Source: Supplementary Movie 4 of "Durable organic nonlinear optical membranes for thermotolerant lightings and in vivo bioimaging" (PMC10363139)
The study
The authors electrospin fibres in which the organic dye DAST is held in a crosslinked cyclodextrin (HPβCD) matrix, measure their optical properties, and test them as a stain for live bacteria.

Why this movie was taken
It is one of three movies of live Escherichia coli (strain BNCC133264) cultured with the fibres (about 5 mg in 10 mL of Luria-Bertani culture at 37 °C); the companions use bright field and 488 nm one-photon excitation. Here a 1000 nm femtosecond laser excites two-photon fluorescence, collected at 560–590 nm on a Zeiss LSM 880 NLO confocal microscope. The single panel shows this signal in pseudo-colour orange on black; it reports DAST dye emission, and there is no separate cell marker. Samples were taken 8, 24 and 96 h after fibre addition; which one this movie shows is not stated. The frame interval and total duration are not given. Scale bar 2 µm.

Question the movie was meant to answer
Where does two-photon fluorescence appear in the live culture, and how do its position and brightness behave over time?

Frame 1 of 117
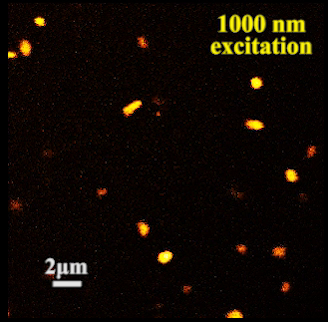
The bacteria in this culture are E. coli, rods bounded by an inner membrane, a thin wall and an outer membrane, living alongside fibres that hold DAST in crosslinked cyclodextrin. DAST's chromophore is a stilbazolium cation. Related cationic styryl dyes are known to be drawn toward the negatively charged envelope and the negative-inside membrane potential, and to emit more strongly when binding restricts their twisting. Dye leaving the fibres could therefore concentrate in or on cells and light up there, while free dye stays dim. The experiment probes whether this happens in live culture and whether the signal lasts as cells drift, tumble or swim.

At this moment DAST emission is confined to discrete bodies in a nearly dark medium, and no fibre is visible. One is a clear rod about 1.4 µm long and 0.6 µm wide, and others are short ovals or discs under 1 µm across, as expected of small E. coli lying flat, tilted or end-on. Their signal fills the whole outline, so membrane and cytoplasmic dye cannot be separated. Dimmer bodies are probably cells off the thin two-photon focal plane, though weaker dye loading or small dye particles are possible. Unstained cells would be invisible, and one frame cannot show viability or motility.

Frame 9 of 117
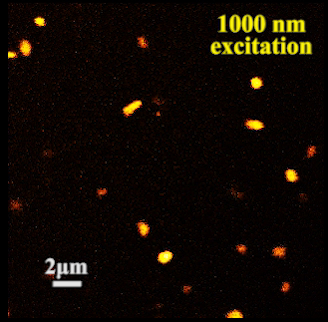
The bacteria show no detectable change over these frames: every DAST-bright rod, oval and disc keeps its position, tilt and brightness, and the medium stays dark. This cannot be taken as proof that the cells are attached or immobile, because even the ragged edges and the background speckle repeat, so the movie is probably still showing a single laser scan.

A free E. coli cell of this size should be displaced and turned by Brownian motion within about a second, even without flagella, so a fresh scan would be expected to reveal at least some shift in any unattached cell. For the same reason, the constant brightness does not yet tell us whether DAST stays bound or resists bleaching. Motility, dye retention and photostability all remain open until the scan refreshes.

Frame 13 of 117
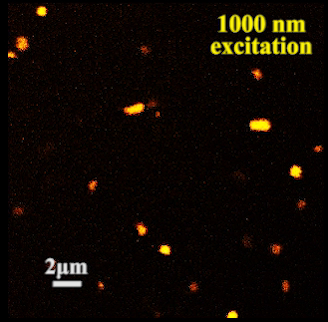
The bacteria now show themselves to be loosely suspended, jostling and turning in the medium, because the scan has refreshed and, matching nearest neighbours, most DAST-bright bodies have shifted by about 0.2–0.8 µm. Neighbours move in different directions, so stage drift or bulk flow cannot explain it. The clear rod has swung by roughly 20° with little net displacement. Such short, uncoordinated steps are what thermal collisions would produce, and no cell shows an obvious directed run; without a frame interval, though, slow swimming cannot be excluded. A few bodies, including the small spot beside the rod, hardly move and may be attached.

Brightness changes in both directions: one oval becomes a longer, brighter rod, while a bright disc above it dims. Cells tilting and bobbing through the thin two-photon plane probably cause this, rather than dye uptake or bleaching, which strengthens the out-of-focus reading of dim bodies. The DAST signal travels with the moving bodies, and the medium stays dark, consistent with bound dye.

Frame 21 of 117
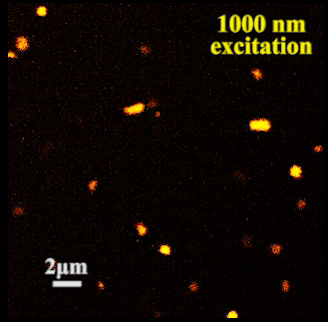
The bacteria show no new behaviour in this interval: each DAST-bright rod, oval and disc keeps its place, tilt and brightness, and even the ragged cell outlines and background speckle repeat. The movie is therefore almost certainly holding one laser scan again, so this stillness is not evidence that the cells have settled or that their dye resists bleaching.

The cells' movement can be judged only from one scan to the next, and so far that gives a single step. For freely suspended cells of this size, Brownian motion typically produces shifts of about half a micrometre and turns near 20° within a few tenths of a second. If the scans were much further apart, steps that small would suggest cells slowed by a nearby surface or weakly tethered. Matching each body to its nearest neighbour also favours short steps, so a fast swimmer could have been missed.

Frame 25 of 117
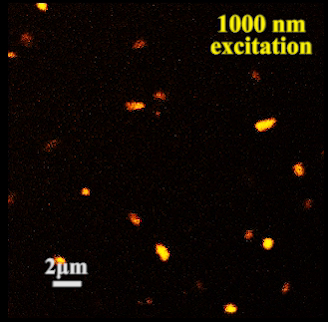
The bacteria take a second round of short, uncoordinated steps as the scan refreshes. Most matched cells shift about 0.2–0.9 µm in differing directions, much as in the first step, and none shows an obvious directed run. Repeated Brownian jostling remains the simplest reading, though slow or brief swimming is not excluded. The small spot beside the clear rod again stays almost fixed, so it is probably attached to the surface, whether cell, fragment or dye particle.

Cells also keep moving in depth. Beside the scale bar, where only a faint smear lay, a DAST-bright body now appears, most likely a cell rising into the two-photon plane. A compact oval now shows a rod outline about 1.3 µm long, far too abrupt for growth and best explained by an end-on cell tipping flat. Nearby, a dim body has probably become the bright disc about 0.7 µm away, while the clear rod and several others dim. Such side-by-side gains and losses fit focus changes. The bodies that hold their place are a cleaner test, however, and all three of them (the small spot and two near the field's edges) are about 13–21% dimmer than in the previous scan, so some bleaching or dye loss may be starting. The medium remains dark.

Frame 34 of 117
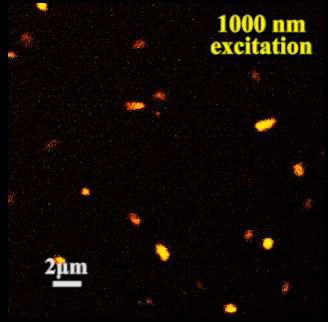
The bacteria give no new information on movement here: each DAST-bright rod, oval and disc keeps its place, tilt and brightness, and the speckle in the medium repeats too, so the movie is still holding the scan that appeared by frame 25. This stillness says nothing about attachment, dye retention or bleaching.

The held scan does offer one modest clue about how the cells move. The laser builds the image line by line, so a cell swimming quickly while being scanned would probably look sheared, stretched or cut off. The brighter bodies instead have compact outlines of plausible E. coli size, so they probably moved less than a cell width while the beam crossed them. That fits Brownian jostling, although slow swimming would look the same. The faint, broken rod is probably a cell out of focus yielding few photons, and its gaps should not be read as internal structure.

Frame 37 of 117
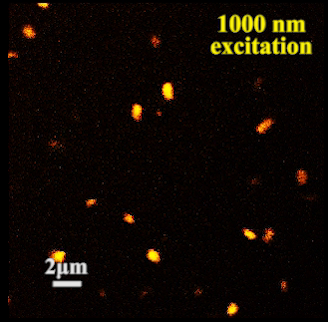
The bacteria take a third round of jostling, and this one includes a much larger turn. The clear rod swings from nearly crosswise to nearly upright, about 80–90°, while its centre moves only about 0.4 µm. Thermal rotation over a few tenths of a second could do this, especially if the cell was tilted in depth, but a flagellar tumble or an exchange with a neighbour cannot be excluded. Most other matched cells shift about 0.3–0.8 µm in differing directions; one dim cell may have gone about 1.2 µm, which is too little to show swimming. The tiny spot beside the rod stays put for a third scan, strengthening the case for attachment.

DAST brightness proves reversible: the clear rod, which dimmed in the previous step, is bright again, and its dim neighbour now shows a bright rod outline. Meanwhile the formerly bright disc and the rod toward the opposite side fade. Movement through the focal plane explains this better than bleaching or dye loss, although slow bleaching could still be hidden.

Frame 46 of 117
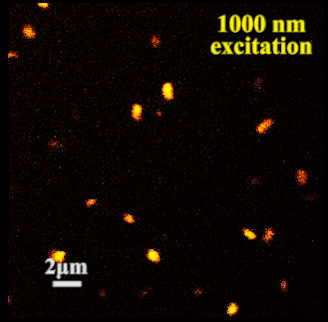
The bacteria give no new evidence of movement: every DAST-bright rod, oval and disc keeps its place, tilt and brightness, and the speckle in the medium repeats, so the movie is still holding the third refreshed scan. Attachment, dye retention and bleaching cannot be judged from this stillness.

The held scan does hint at the cells' growth state. The two bright, nearly upright neighbours are only about 1.2 µm long and 0.7–0.8 µm wide, and neither shows a clear mid-cell constriction. E. coli growing fast in rich broth are typically 2 µm or longer, with some visibly dividing, whereas nutrient-starved stationary-phase cells become short and stubby. Since even the earliest sample was taken 8 h after fibre addition, these cells are probably in or near stationary phase, when motility often falls. Tilt in depth could also shorten the outlines, and blur could hide a septum, so this remains a guess.

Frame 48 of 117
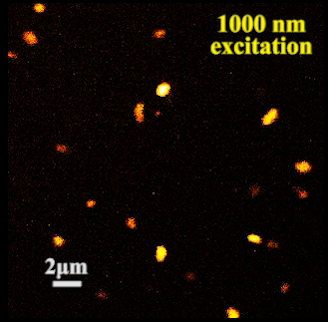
The bacteria take a fourth round of uncoordinated jostling. Most matched cells shift about 0.2–0.7 µm, while one near the scale bar may have moved about 1 µm. Two close neighbours move roughly the same way, perhaps by chance or through shared fluid, but surrounding cells do not follow. Another cell changes from nearly upright to crosswise, which probably reflects thermal rotation, though a tumble cannot be ruled out. The tiny spot stays within about 0.1 µm, further supporting attachment.

Tilting may explain one brightness gain: the brighter of the two upright neighbours becomes shorter, rounder and more intense. A rod tipping end-on would stack more dye-loaded cell body along the beam, although refocusing could contribute. Its neighbour dims, while two cells on the opposite side brighten markedly. Gains in moving cells show that depth and tilt dominate their brightness, but do not exclude bleaching, because such cells can enter the plane relatively unexposed. The stationary bodies give a mixed answer: one near a corner has lost about 40% of its displayed brightness since the first scan, another at the field edge has lost about a third since the second, and the tiny spot has not faded. The medium stays dark, so DAST emission remains concentrated in discrete bodies.

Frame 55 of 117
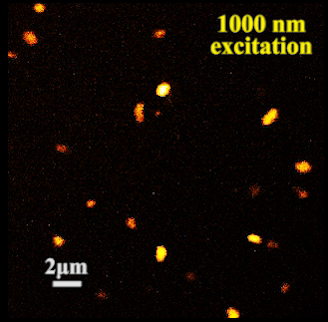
The bacteria give no new evidence of movement or dye behaviour: every DAST-bright body keeps its place, tilt and brightness, and the background speckle repeats, so the movie is still holding the fourth refreshed scan. Neither attachment nor photostability can be read from this stillness.

The held scan does show how the cells are dispersed. Nearly all the stained bodies lie singly, separated by dark medium, with no clumps, chains or fibre-bound layer in this field. Cationic compounds can, at high enough doses, neutralise the negative bacterial surface and make cells stick together, so the scattered pattern gives no sign that DAST is doing this here. The bright crosswise cell and its dim neighbour, about 1.3 µm apart, could be recently separated sisters, but a chance encounter at different depths is equally plausible. Dispersal alone does not show that the cells are healthy, since dead cells can also remain suspended singly.

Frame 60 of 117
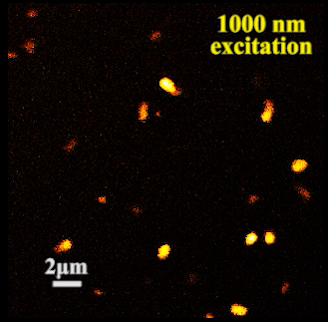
The bacteria take a fifth round of jostling, and several now reveal their tilt directly. Most matched cells shift about 0.2–0.8 µm in differing directions, with no obvious directed run, while the tiny spot again stays fixed. The rod that was evenly DAST-bright has turned by roughly 30° and now has one bright end and one dim end. The simplest reading is that one pole has dipped out of the thin two-photon plane; abrupt dye transfer between poles is less likely, though movement during the scan could contribute.

The intense disc now extends into a rod-like outline with a dim tail, supporting the earlier idea that it was a cell seen nearly end-on. The tail could instead be a second, defocused cell, since a faint smear lay there before.

The dim member of the close pair now matches its partner's brightness, so it was probably out of focus rather than poorly stained. Two cells near the far corner fade meanwhile, and the medium stays dark.

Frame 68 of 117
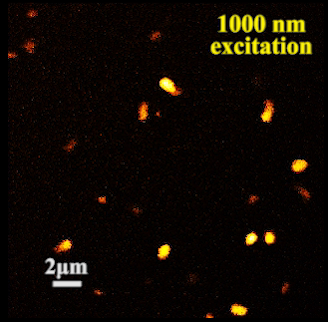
The bacteria show no further movement or change in dye signal: every DAST-bright body keeps its place, tilt and brightness, and the background speckle repeats, so the movie is still holding the fifth refreshed scan. Attachment, dye retention and bleaching cannot be judged from this stillness.

The held scan does leave open whether all cells carry the same dye load. The intense cell lies only about 2.5 µm, centre to centre, from the moderately bright upright rod beside the tiny spot, yet is far brighter, so their surroundings in the medium can hardly differ much. Depth and tilt probably explain most of this, since other cells have brightened and dimmed between scans. Real differences are also possible: a stronger membrane potential could draw in more of the cation, while a damaged envelope could let dye reach internal binding sites such as nucleic acids. Without a viability marker or depth series, brightness here cannot be read as vitality.

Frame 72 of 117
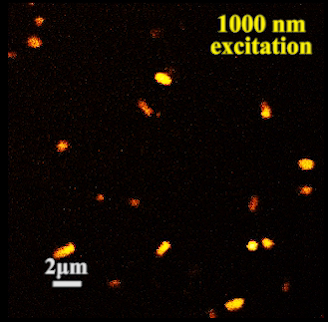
The bacteria take a sixth round of jostling as the scan refreshes, and one cell strengthens the tilt explanation. Near the scale bar, a rod with a bright pole and a dim one now emits far more evenly along about 1.5 µm, as if it had partly levelled into the two-photon plane, although the same end stays the brighter. Dye moving between poles would not readily explain the longer outline.

Most matched cells shift about 0.2–0.7 µm in differing directions; one dim body may have gone 1.3 µm, still too little to show swimming. The close pair moves the same way by about 0.4–0.5 µm but turns independently, suggesting shared fluid motion or chance rather than a rigid link. The rod beside the tiny spot swings by roughly 40° and dims, while the spot stays fixed.

The intense cell has lost its dim tail and a faint smear lies beyond its other side, so the tail may have been a second, defocused cell. Several dim mobile cells brighten, as depth changes would allow. The stationary bodies keep fading, however: the two larger ones are now down to about half of their early displayed brightness or less, and the tiny spot has dimmed by about a quarter. Bleaching or dye loss is therefore likely where a body stays in the plane, unless the focus is drifting.

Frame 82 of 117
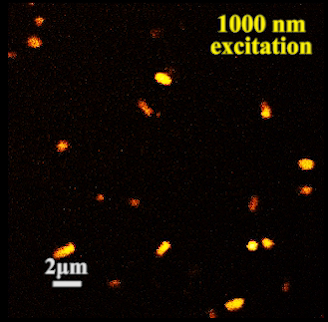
The bacteria show no new movement or change in dye signal: every DAST-bright body keeps its place, tilt and brightness, and the background speckle repeats, so the movie is still holding the sixth refreshed scan. It offers no new test of attachment, dye retention or bleaching.

The held scan does bear on what makes the cells bright. DAST crystals are known for strong second-harmonic generation, but at 1000 nm excitation that light would appear near 500 nm, outside the 560–590 nm collection band, so the signal is better read as two-photon fluorescence. The cells' own flavins are excited only weakly at this wavelength and would probably be much dimmer than the brightest rods. Bound DAST therefore remains the likeliest source, though an unstained control would be needed to exclude autofluorescence in the faintest bodies.

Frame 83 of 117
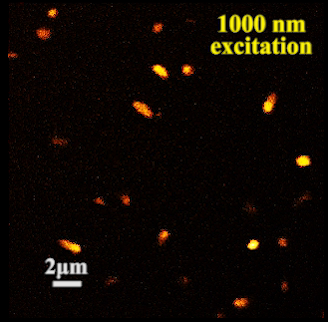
The bacteria take a seventh round of jostling as the scan refreshes, and two cells now come apart. Near the opposite end of the field from the scale bar, two bright neighbours about 1.1 µm apart end up about 2 µm apart: one barely moves, while the other shifts about 1 µm and dims. Diffusion explains this, and it argues against any lasting bond between them. Two cells in a far corner move the same way by about 0.9–1.1 µm, perhaps through shared fluid or slow swimming, but the rest do not follow.

The faint smear beside the intense cell has probably become a separate DAST-bright disc about 1.9 µm from it, so the earlier dim tail was more likely a second, defocused cell than one cell's tilted end. The rod above the scale bar, more even before, swings by roughly 50° and again has one clearly dimmer pole. It is the same pole as earlier, so lasting tilt fits, but uneven dye loading in this cell is possible too. The rod by the fixed spot brightens along its length while others fade, so focus still explains the changes in moving cells best.

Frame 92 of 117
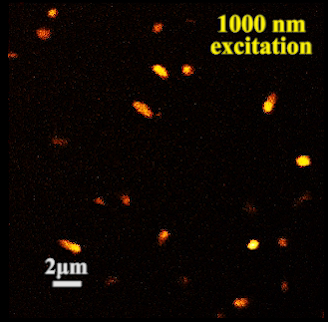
The bacteria show no new movement or change in dye signal: every DAST-bright body keeps its place, tilt and brightness, and the background speckle repeats, so the movie is still holding the seventh refreshed scan. Attachment, dye retention and bleaching again cannot be judged from this stillness.

The held scan does help in asking whether the dye gathers at cell poles. Some cationic dyes are known to favour cardiolipin, a negatively charged lipid enriched at E. coli poles, so the two rods with one bright end might suggest polar binding. The rod beside the fixed spot argues against this as a general pattern, because its signal is nearly even from end to end, with no bright caps. The one-ended rods also brighten along a slope rather than in a compact cap. Tilt therefore remains the better explanation, although the rod above the scale bar has kept the same brighter end for three scans, which leaves room for uneven dye loading, and for the other one-ended rod two overlapping cells are also possible.

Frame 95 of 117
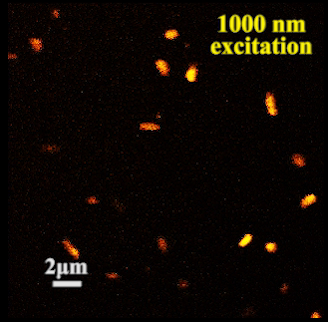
The bacteria take an eighth round of jostling, with mostly short, uncoordinated steps. The rod beside the fixed spot makes one of the larger ones, shifting about 1.3 µm and turning by roughly 30°, while the spot moves only about 0.1 µm. This cell is therefore free of the spot rather than tethered to it. One such step is not evidence of swimming.

The one-ended rod on the far side of the field is now nearly evenly DAST-bright along about 1.4 µm, which favours a single tilted cell levelling into the two-photon plane over the overlapping cells suggested earlier. The intense disc likewise becomes a short rod, as expected of a nearly end-on cell tipping over. A disc in the upper pair meanwhile brightens and gains a dim end.

Two neighbours near one edge seem to swap brightness, probably by changing depth, although a larger move by the bright cell would look similar. Moving cells thus still brighten and fade side by side. The stationary bodies show the other trend: the two larger ones keep little more than a third to under a half of their early displayed brightness, as bleaching or dye loss at a fixed place would produce. The medium stays dark.

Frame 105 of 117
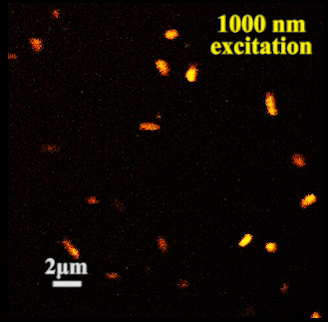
The bacteria show no new movement or change in dye signal: every DAST-bright body keeps its place, tilt and brightness, and the background speckle repeats, so the movie is still holding the eighth refreshed scan. It adds nothing on attachment, dye retention or bleaching.

The held scan does suggest that the cells are crowded near a surface. About 20 stained bodies lie in a field roughly 22 µm across. If the focal slice is about 2 µm deep, that corresponds to around 2 × 10¹⁰ cells per millilitre, whereas saturated E. coli cultures in rich broth usually reach only a few times 10⁹. The cells have therefore probably settled toward the glass or been concentrated during mounting. A nearby surface would fit the three bodies that hold their place and would slow the cells' Brownian steps. The slice depth is my assumption, though, so this density is only a rough estimate.

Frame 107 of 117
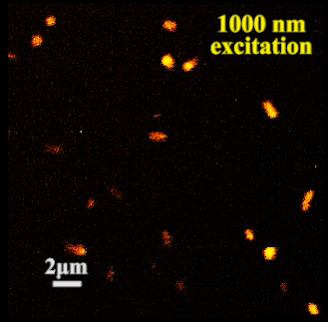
The bacteria take a ninth round of jostling. Most matched cells shift about 0.2–0.9 µm, with no clear directed run. Three neighbours at one edge all move the same way by roughly 0.5–0.6 µm, but the long rod nearby and the rod by the fixed spot move the opposite way. Shared local fluid motion or chance therefore fits better than stage drift. The spot again moves only about 0.1 µm while its neighbouring rod moves nearly 0.9 µm away.

One moderately DAST-bright cell has vanished, with no unmatched body nearby. It probably left the thin two-photon plane: bleaching or dye loss would have to single out one cell while others brighten, including one in the nearest pair and the intense disc. A larger sideways move cannot be excluded.

The rod above the scale bar turns by roughly 35–40°, yet apparently keeps the same bright end. Persistent tilt explains this, but uneven dye loading in this cell is also possible. The medium stays dark.

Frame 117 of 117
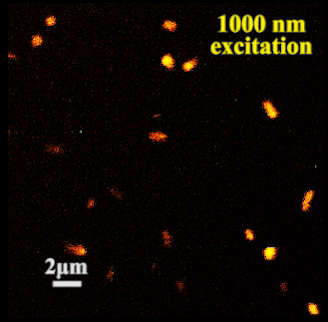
The bacteria show no new movement or change in dye signal: every DAST-bright body keeps its place, tilt and brightness, and the speckle in the medium repeats, so the movie ends on the ninth refreshed scan.

In this held scan, the long rod near the edge, about 1.5 µm long, has a slight sidestep at mid-length, and the intense disc has an abruptly straight edge. The sidestep could be an early division constriction, but E. coli usually divide when longer. Movement between scan lines could explain both shapes.

Across the ten scans, DAST emission stays in discrete, mostly mobile bodies while the medium remains dark, as expected if cells hold bound dye. Their steps, about 0.45 µm in the middle of the range, do not build into runs: for eight cells followed throughout, mean squared displacement about doubles over two scans and then grows no faster, as in Brownian motion. Moving cells brighten and fade reversibly, which fits focus changes. The bodies that hold their place do not recover: the two larger ones end at roughly a third to two fifths of their early displayed brightness and the tiny spot at about three quarters, without visibly spreading as strong defocus would make them. Bleaching or dye loss is therefore likely, though a small focus drift is not excluded. Viability, active swimming and the dye's location within cells remain unresolved.

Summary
DAST is a cationic styryl dye. From related dyes, it probably leaves the fibres, is drawn to the negatively charged, negative-inside *E. coli* envelope, and brightens when binding restricts its twisting. The movie does not show uptake: bodies of *E. coli* size already emit at frame 1, and no fibre is in view.

There is no clock, so times are frame numbers. The movie holds ten scans, refreshed at frames 13, 25, 37, 48, 60, 72, 83, 95 and 107. At each, most matched bodies shift about 0.2–0.9 µm (median about 0.45 µm) and turn in differing directions. Followed over several scans, displacement grows no faster than a random walk would allow, which fits Brownian motion. Larger steps reach about 1.3 µm, and slow swimming is not excluded. Three bodies stay within about 0.2 µm at every step and are probably attached, which also rules out stage drift.

Mobile cells brighten and fade side by side, best explained by tilting and bobbing through the thin two-photon plane. The three stationary bodies instead fade over the movie. The medium stays dark.

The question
The movie answers this partly. Position is clear: two-photon emission lies in discrete rods, ovals and discs against a dark medium in every scan (frames 1, 34, 60, 83, 117), and moves with the mobile ones. This fits bound DAST in or on cells. The companion bright-field movie shows rods of similar size jostling in the same way, but in another field, so it cannot show which cells are unstained. Without a cell marker or unstained control, the movie cannot prove identity, exclude all autofluorescence or separate envelope from cytoplasm.

Brightness has two behaviours. Mobile cells change reversibly (frames 25–37, 60–83), mainly through focus. Stationary bodies lose signal: by frame 117 the one near a corner keeps about a third of its frame 1 displayed brightness, the one at the field edge about two fifths of its frame 13 value, and the tiny spot about three quarters. The movie therefore does not show a photostable signal. Viability, active motility and hours-long retention are not shown.

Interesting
1. Stationary bodies fade while mobile ones do not do so consistently. The larger corner body dims at every refresh, without its outline spreading, which favours bleaching or dye loss over simple defocus. The faint medium signal falls by only about a fifth, so a drop in laser or detector output would not account for it all. Moving cells may escape because they spend time out of the plane (high confidence in the fading, moderate in the cause). Test: image immobilised cells as depth stacks at several laser doses, with unexposed controls.

2. The rod above the scale bar keeps the same brighter end in five successive scans (frames 60, 72, 83, 95, 107), most nearly even at 72. Another one-ended rod becomes even at 95, as tilt predicts. Tilt is likeliest for both, but uneven dye binding in the first, perhaps to polar lipids, is possible (low confidence). Test: image flat, immobilised cells in three dimensions with a membrane marker, comparing cardiolipin-deficient mutants.

3. The cells are short, mostly under 1.6 µm, without clear constrictions, and many in the companion bright-field movie measure only about 1–2 µm. Stationary-phase cells shorten, but one laboratory strain still averaged 2.6 µm after two days (PMC7298701), so strain, dye exposure or tilt may also contribute (low to moderate confidence). Test: compare growth curves, cell length and colony counts with and without fibres, then transfer cells to fresh broth.

